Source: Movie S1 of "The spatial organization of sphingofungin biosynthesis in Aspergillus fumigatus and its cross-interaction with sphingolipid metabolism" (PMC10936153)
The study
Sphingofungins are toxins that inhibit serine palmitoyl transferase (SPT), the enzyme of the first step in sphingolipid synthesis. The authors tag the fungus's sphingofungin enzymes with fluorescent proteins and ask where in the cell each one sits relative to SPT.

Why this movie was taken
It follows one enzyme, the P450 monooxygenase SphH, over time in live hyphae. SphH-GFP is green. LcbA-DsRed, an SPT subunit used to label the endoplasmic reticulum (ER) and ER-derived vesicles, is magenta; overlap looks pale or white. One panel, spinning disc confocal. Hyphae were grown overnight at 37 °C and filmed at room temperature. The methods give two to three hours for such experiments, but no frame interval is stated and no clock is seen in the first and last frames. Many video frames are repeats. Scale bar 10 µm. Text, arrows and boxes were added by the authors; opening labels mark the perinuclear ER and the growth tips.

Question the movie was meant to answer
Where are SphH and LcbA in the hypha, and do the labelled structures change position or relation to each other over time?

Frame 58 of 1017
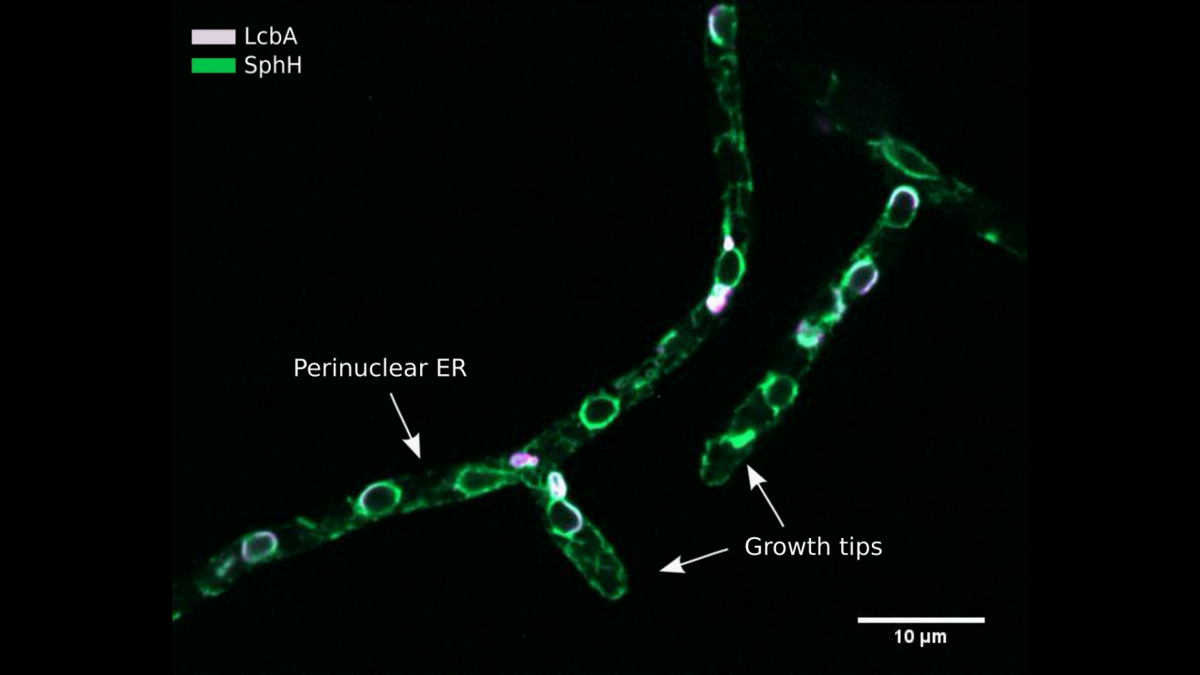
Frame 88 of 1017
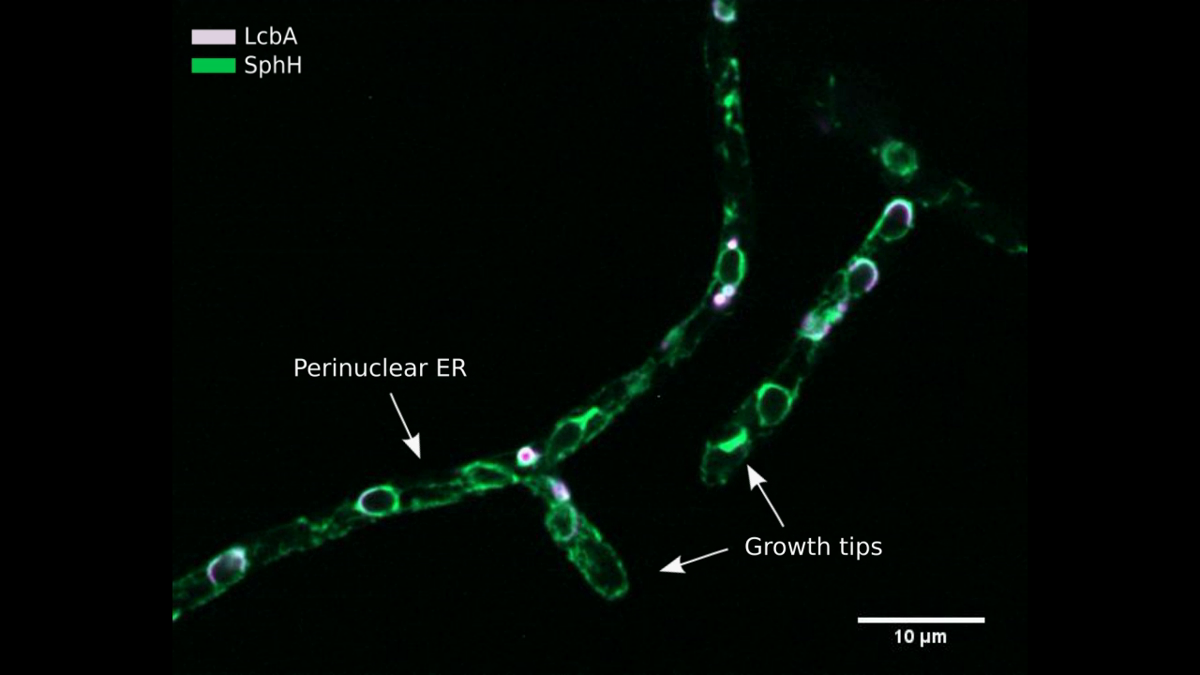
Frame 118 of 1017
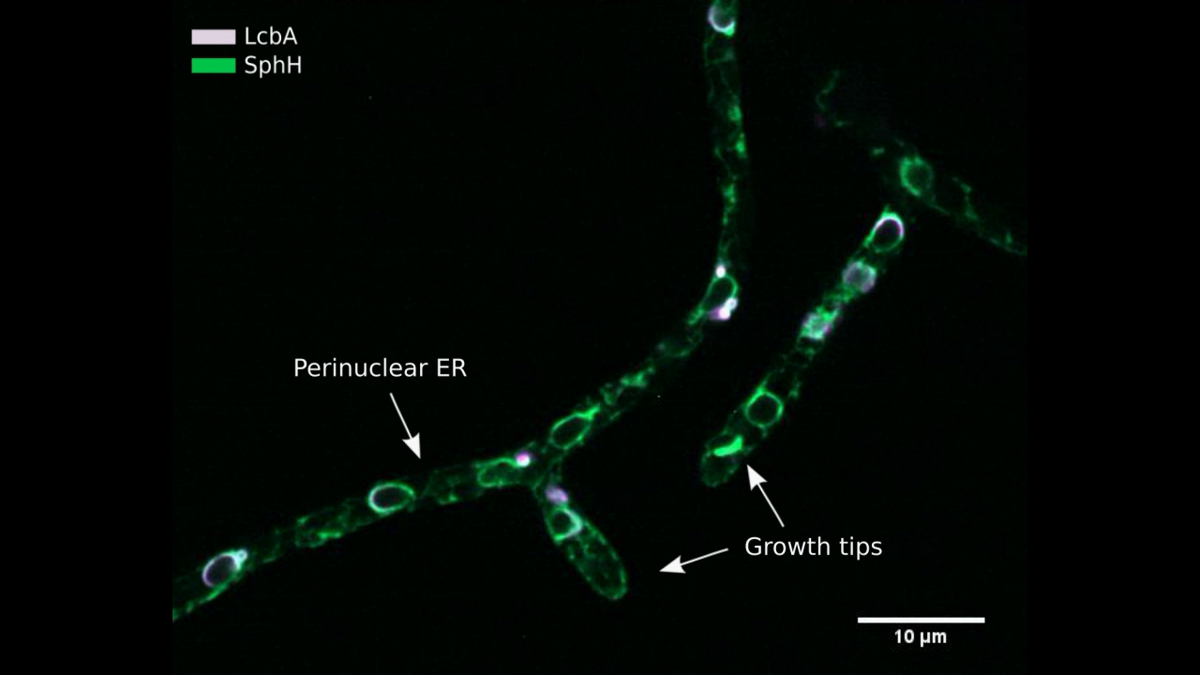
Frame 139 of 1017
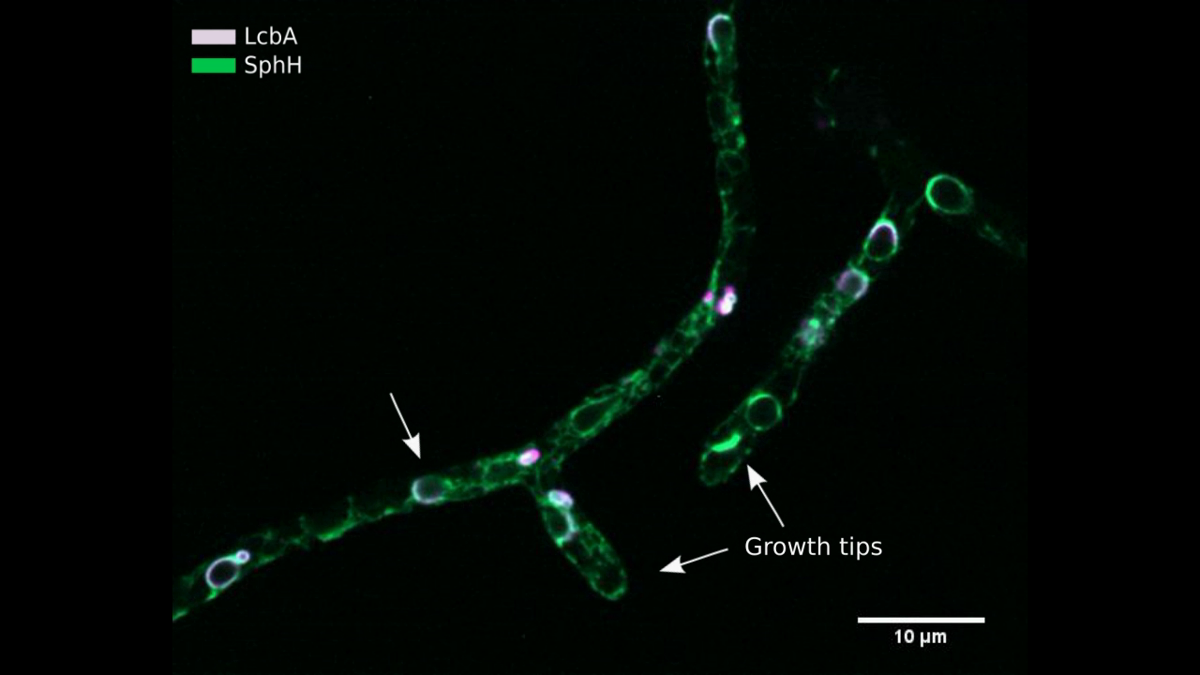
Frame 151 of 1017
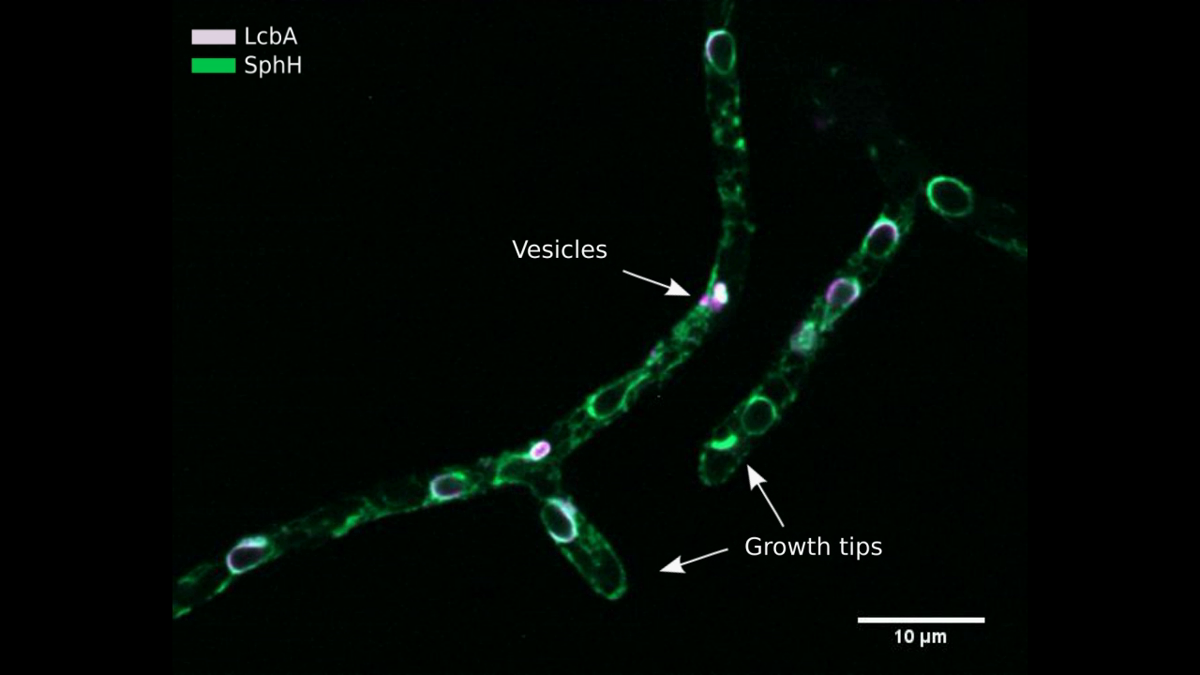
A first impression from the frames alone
Nuclei in one hypha keep different SPT labelling, even when pressed together or when they pass each other. Seen: SphH-only rings and LcbA-rich rings coexist throughout. Two of them touch around frames 319-334 and still keep their labels. The neighbour's SphH-only nucleus passes the LcbA-rich one at the junction by about frames 116-151, then stays SphH-only to the end. Established: the outer nuclear envelope is normally continuous with the ER, so a mobile membrane protein should spread. Inference: either the envelopes are poorly connected, LcbA is held in place, or each nucleus supplies its own LcbA (nuclear autonomy or a mixed-genotype hypha). Any of these would place the toxin's target away from SphH on some nuclei. DsRed tetramerisation could also immobilise it.

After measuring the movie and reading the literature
Uneven enzyme labelling of nuclei, probably tag-made
In one fungal thread some nuclei are coated with the red-tagged sphingolipid enzyme and others scarcely at all, but the red label sits in patches on single nuclei, and in the one field shown the paper's green-tagged version coats all visible nuclei, so the red tag and overexpression are the likelier, though untested, cause.

What cannot be tested here comes first: there is no z-stack, nuclear marker, bleaching experiment or monomeric LcbA tag in these movies, so the cause below is inferred.

The first reader noticed that nuclei in one hypha carry very different amounts of LcbA, an SPT subunit, although SphH rings them all. Of five rings I measured, three are LcbA-poor and two LcbA-rich. The one touching pair keeps red/green ratios of 0.15-0.18 and 0.56-0.67 across frames 403-551, with contact visible from about frame 299. The nucleus that leaves the faint stub sits beside an LcbA-capped one and then moves into the right arm, still green. Bleed-through, bleaching and the single field shift do not account for this.

Two parts fail. The stub nucleus does not stay SphH-only: an LcbA crescent is visible on its left edge from about frame 783 (seen, not quantified). It may have arrived, or rotated into the section. And a cytoplasm shared with the neighbour hypha is assumed, not shown.

The informative feature lies within nuclei. In three of three LcbA-rich tracks the red label is uneven along the ring, for example 199 against 11 display units, while SphH closes the circle. Some of this is noise or thicker membrane: poor rings also vary four- to eightfold, the branch nucleus drops to fourfold for a time, and SphH is somewhat brighter at the cap. Still, a protein that stays patchy on one envelope needs no gap between nuclei, nuclear autonomy or heterokaryon to differ between them. Of the reader's options, 'LcbA is held in place' fits best.

What holds it? In the paper's Fig S3, one field per strain, LcbA-DsRed alone forms bright bodies and faint crescents, whereas LcbA-GFP fills the ER and about five clear rings alike. DsRed crescents also occur without SphH-GFP (Figs 2A and S6) and in one of four other movies (S2). The constructs are overexpressed. I infer that a tetramerising tag, high expression or both gather LcbA into patches, about 65%. Against this, exchanging tags leaves the correlation low (Fig 3A), though SphH-DsRed is patchy too; and a monomeric tag can also give stacked ER (PMC2737311).

The paper reports incomplete overlap as ER sub-domains and does not compare nuclei. My limited search found no report of nucleus-to-nucleus SPT differences. The pattern is in the image; its reading as a toxin target kept off particular nuclei is probably an artefact of tag and expression, with focal plane adding apparent cases.

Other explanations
1) Focal plane or nuclear rotation: an LcbA cap above or below the optical section makes a nucleus look LcbA-poor. About 35% as cause of some cases (not exclusive). For: caps are partial; a crescent comes into view late on one LcbA-poor nucleus; cap position on the junction ring differs early and late. Against: 3 of 3 measured LcbA-poor rings stay low through their tracks, though single-plane data cannot exclude it.
2) Genuine SPT sub-domain of ER, independent of tag, about 15-20%. For: tag-swap result in Fig 3A and the authors' reading. Against: LcbA-GFP looks general in Fig S3 (one field).
3) Poorly connected envelopes, about 5%. For: the one touching pair keeps unequal label. Against: unnecessary, as LcbA is uneven within one envelope; not tested by bleaching.
4) Nuclear autonomy, about 5%. Untested; not needed, and within-nucleus caps are not predicted by it.
5) Heterokaryon, about 3%. Untested; LcbA-DsRed crescents occur in other strains.
6) Some green rings are not nuclei: likely for many small rings after about frame 600; less likely for the early large rings, which the authors label perinuclear ER. No histone marker here.
7) Bleed-through or bleaching as whole cause: rejected; greenest pixels R/G about 0.03, both channels fade throughout. Bleed-through could still supply part of the faint red on poor rings.

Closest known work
Nearest opened: PMC10936153 (source): same separation of SphH and LcbA, read as ER sub-domains; what it leaves unsaid is that LcbA differs from nucleus to nucleus and that LcbA-GFP looks unlike LcbA-DsRed in its own Fig S3. 
PMC2737311 (opened, passages): overexpressed tagged calnexin forms stacked smooth ER; cites earlier work where non-oligomerising GFP abolished stacking, yet finds monomeric mCherry-calnexin still stacks. Same kind of held membrane domain; animal cells, another protein; cautions that the tag alone may not be the cause. 
PMC8430881 (abstract only): HMG-CoA reductase membrane domain induces stacked ER, label also on nuclear envelope; plant. 
PMC3691152 (abstract only): Sec63-GFP in Aspergillus nidulans labels peripheral ER and nuclear envelopes; no nucleus-to-nucleus difference in the part seen. 
PMC8057812 (abstract only): yeast HMG-CoA reductases retained at nucleus-vacuole junctions, a genuine one-sided domain; other enzyme and trigger. 
PMC8360590 (abstract only): model of nuclear autonomy in Neurospora; not about envelope proteins. 
Left as new: only the description of persistent nucleus-to-nucleus inequality of this tagged protein, probably without biological meaning.

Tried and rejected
Bleed-through as the whole cause. Splice or repeats: repeats removed, one field shift. First stack attempt ran out of memory, redone in a check. Automatic tracking sat off centre for the stub nucleus, tip ring and early capped ring, so centres were offset by hand; the stub nucleus's late crescent was therefore not quantified. Junction ring not tracked between frames 223 and 433, so identity across that gap is not claimed. General ER pixels at matched green level had too mixed a red range for a clean bleed-through reference. Fig S3 pixels not available for measurement; judged by eye. The claim of within-nucleus contrast exceeding between-nucleus contrast is withdrawn as a numerical comparison, since it set percentiles against medians.

